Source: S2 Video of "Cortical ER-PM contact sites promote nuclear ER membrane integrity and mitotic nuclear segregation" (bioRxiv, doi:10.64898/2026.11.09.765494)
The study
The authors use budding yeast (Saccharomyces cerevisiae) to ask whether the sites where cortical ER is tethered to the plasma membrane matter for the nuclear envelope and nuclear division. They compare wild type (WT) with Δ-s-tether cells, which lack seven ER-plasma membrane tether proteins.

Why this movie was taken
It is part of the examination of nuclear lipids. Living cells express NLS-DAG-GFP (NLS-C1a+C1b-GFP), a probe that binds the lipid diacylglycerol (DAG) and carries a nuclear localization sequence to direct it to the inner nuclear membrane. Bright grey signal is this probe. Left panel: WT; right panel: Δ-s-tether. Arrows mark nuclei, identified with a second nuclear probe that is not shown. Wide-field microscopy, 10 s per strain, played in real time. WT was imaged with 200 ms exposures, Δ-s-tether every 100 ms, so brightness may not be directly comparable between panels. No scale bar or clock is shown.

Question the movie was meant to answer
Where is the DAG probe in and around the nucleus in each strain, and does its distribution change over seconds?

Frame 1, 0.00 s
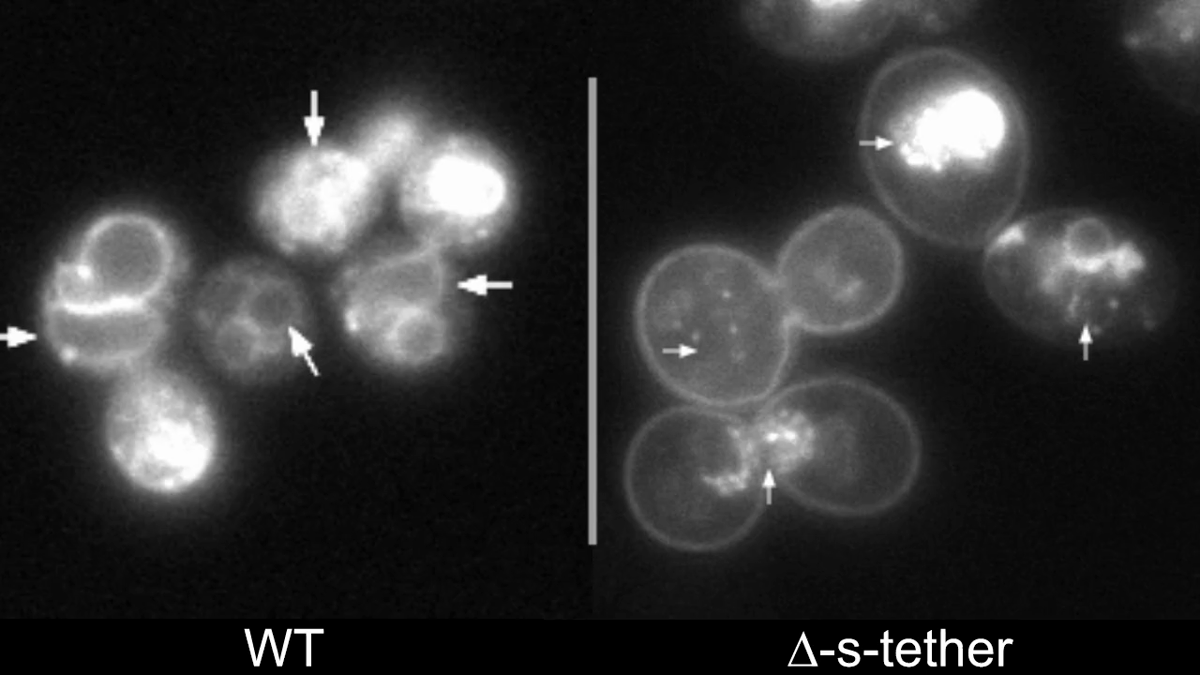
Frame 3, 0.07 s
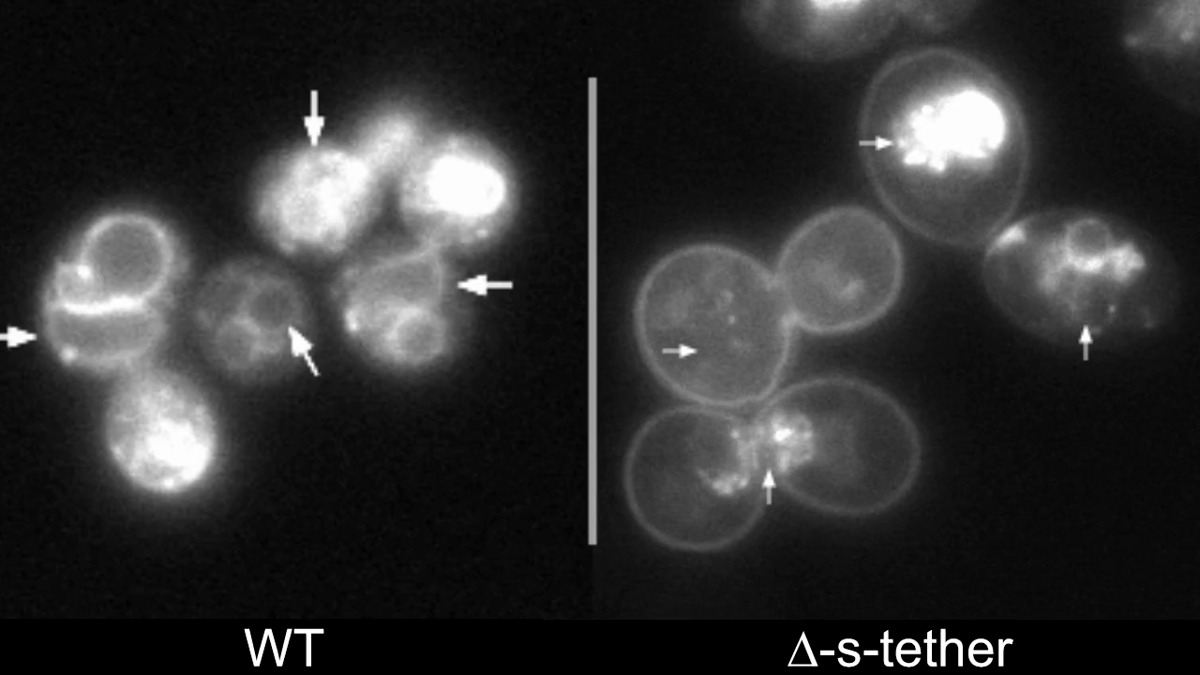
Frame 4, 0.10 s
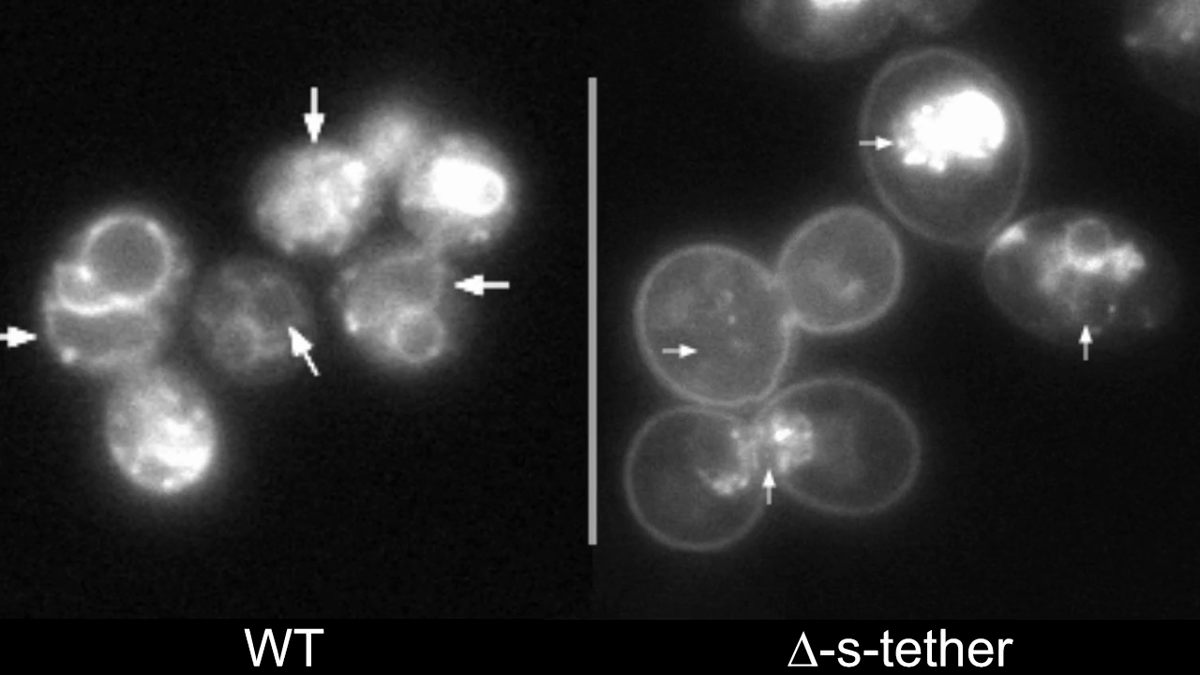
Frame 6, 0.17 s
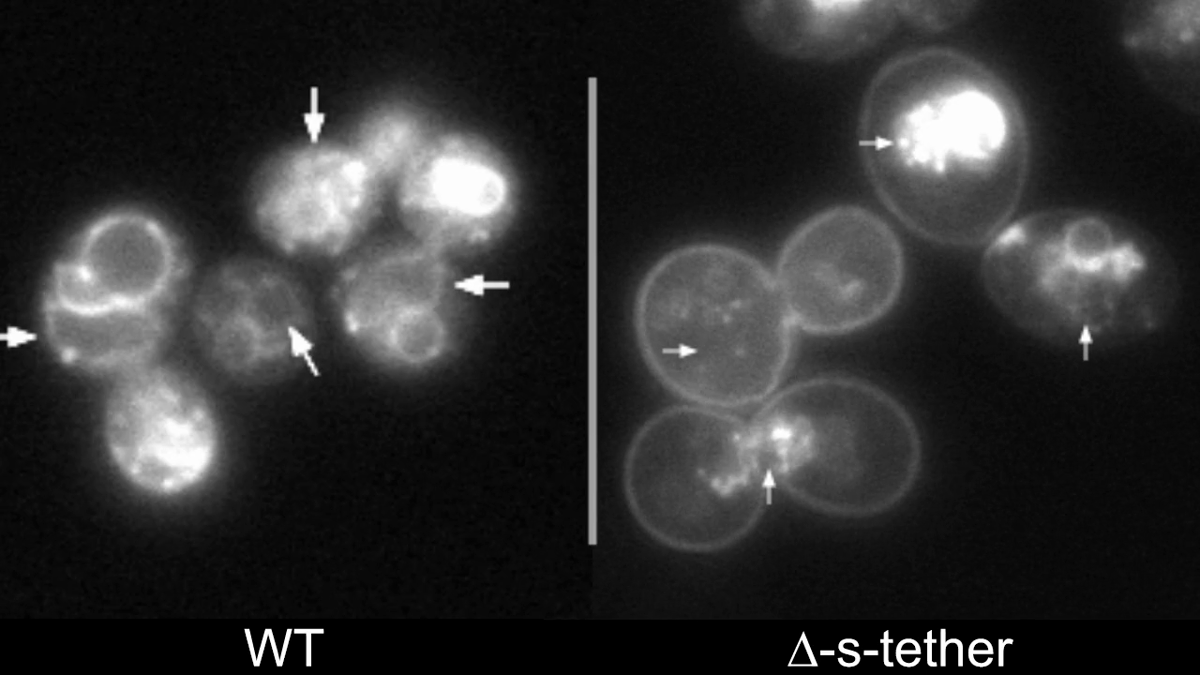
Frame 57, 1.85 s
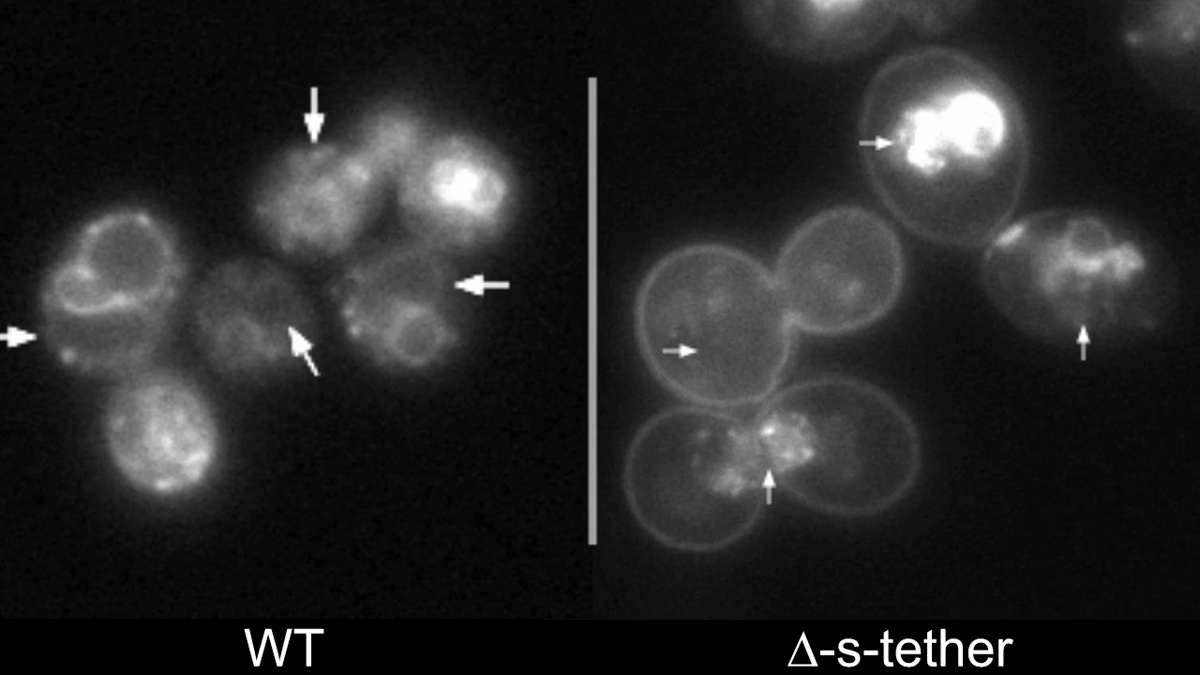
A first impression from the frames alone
A probe carrying a nuclear localization signal outlines the cell surface in the mutant but not in WT. Seen: a thin, steady cell outline in most mutant cells throughout, including dim cells, with no comparable rim in WT even in the early bright exposures. Known: the strain has a two-fold higher DAG to phosphatidic acid ratio [PMC5983861]. Inference: plasma membrane DAG may be raised or more exposed when cortical ER no longer covers and exchanges lipid with it, or nuclear import of the probe may be impaired so that more probe is free in the cytoplasm. These have very different meanings, and the second would also affect the reading of the nuclear signal.

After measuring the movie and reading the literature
Nuclear-targeted lipid probe outlines tetherless yeast cells
In five of six yeast cells lacking the proteins that hold the ER against the plasma membrane, a nuclear-targeted diacylglycerol probe also outlines the cell surface, an outline seen only partly in one of six normal cells, though the movie cannot tell whether the surface holds more of the lipid, more probe reaches it, or focus differs.

Tethers that hold cortical ER against the plasma membrane (PM) are thought to let lipids move between the two. Here a diacylglycerol (DAG) probe carrying a nuclear localization sequence also draws the cell surface in the tetherless mutant. No PM marker, DAG-dead probe or unrelated import reporter was available, so the cause is untested.

What is seen: five of six whole mutant cells have a rim 23-46% above the adjacent cytoplasm, in 95-100% of edge positions clear of saturated nuclei, and it lasts while the cells bleach; the sixth has none. Five of six WT cells score 0.97-1.06. The other WT cell has a partial rim as strong as a mutant's on one side, mostly a vacuole pressed on the cortex with puncta, but with a faint outer line early. An artificial 30% rim was plainly detected in one WT cell, fairly in a second and patchily in three bright ones. Blurring the mutant by 7 px nearly erases its rim, so focus matters. The supported claim is 'stronger and more often complete in these mutant cells', not 'absent from WT'. In stills the rim repeats in a second mutant field (S2 Figure) but in only about 3-4 of some 10 mutant cells in Fig 4B.

The paper shows these outlines without comment. It says the probe 'remains at the PM and vacuole' in WT, names no PM difference between strains and quantifies only the nuclear envelope.

Two explanations remain. The first is more, or more exposed, PM DAG. It fits the strain's raised DAG, the sensor's ability to mark PM when DAG is made there and its near silence there in WT, and raised PM DAG after E-Syt loss in T cells. The second is more cytoplasmic probe. General import failure is out, since both nuclear probes are brighter in mutant nuclei. Partial leakage or higher expression is not: the clearest rims in Fig 4B are on cells whose cytoplasm is also bright with the companion NLS-PA probe. That companion draws no rim in one mutant pair of movie S3, which argues against an optical edge effect but, binding a different lipid, says nothing about the amount of DAG.

The same laboratory has reported DAG all round the PM in sac1 and sac1 Δ-s-tether mutants with another C1 probe. What is left is the same pattern with SAC1 intact and an NLS on the probe. This is a new case of a known kind, useful mainly as a caution when nuclear signal from this probe is compared between strains.

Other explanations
(1) More probe in the cytoplasm (leak from ruptured nuclei, partly weakened import, higher expression), so an ordinary amount of PM DAG becomes visible: about 35%, and may add to the first. For: in Fig 4B the three mutant cells with the clearest rim (the isolated oval and both halves of the anaphase pair) have bright cytoplasmic NLS-PA-mCherry, the oval without nuclear enrichment in that image (by eye). Against: import is not broadly lost, since nuclear NLS-PA is 2.5-fold and NLS-DAG 4.7-fold above WT; one mutant cell with bright cytoplasm has no separable rim; in kap123Δ the import-blocked DAG probe went to the vacuole, not described as PM, and ~40-fold overexpression of the non-NLS sensor gave little PM signal. The NLS-PA probe shows no rim in one S3 mutant mother-bud pair (0.98, 0.96), which argues against an optical edge effect but, as it binds another lipid, does not test DAG. 
(2) Focus, cell brightness or display hiding a WT rim: about 18%. For: 7 px blur removes the mutant rim; three WT cells are too bright for a sure negative; authors report PM signal in WT. Against: vacuole rings resolved in W1 and W3; W4 and W2 would have shown a 30% rim; difference recurs in separate stills. 
(3) Autofluorescence, cell wall or compression halo: about 2%; rim fades with bleaching and is absent from M6.

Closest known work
Nearest: PMC10470028 (opened, same laboratory). C1δ-GFP without NLS: WT has vacuole plus PM restricted to buds; sac1Δ, sac1ts Δ-s-tether and sac1ts inp52Δ inp53Δ show non-polarized DAG around mother and bud PM. Same: DAG probe all round the PM in tether/phosphatase mutants. Differs and left as new: Δ-s-tether with SAC1 intact, and a probe carrying an NLS; its Fig 7/S2A could not be viewed, and S2A does score Δ-s-tether, so even this may be shown there. PMC6371920 (opened): origin of this NLS sensor; WT INM and vacuole, little PM. PMC5983861 (opened): Δ-s-tether lipidomics, no DAG localization in passages read. PMC10897422 (opened): E-Syt loss raises PM DAG in Jurkat cells; other organism. PMC9018018, PMC6863393 (tricalbins): abstracts only.

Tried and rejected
General import failure as sole cause: rejected, both NLS probes are brighter in mutant nuclei. Bleaching: rejected, difference present in the first frames. First ratio measure: spoilt by bright nuclei and neighbours, replaced by edge sectors with synthetic-rim and blur controls. An earlier reading that the NLS-PA probe's lack of rim shows a PM-level PA decrease: dropped, one S3 pair and one still are not a test. Not done: absolute rim brightness (exposure and scaling differ); scripted rim-versus-cytoplasm count in Fig 4B (file not available to scripts).

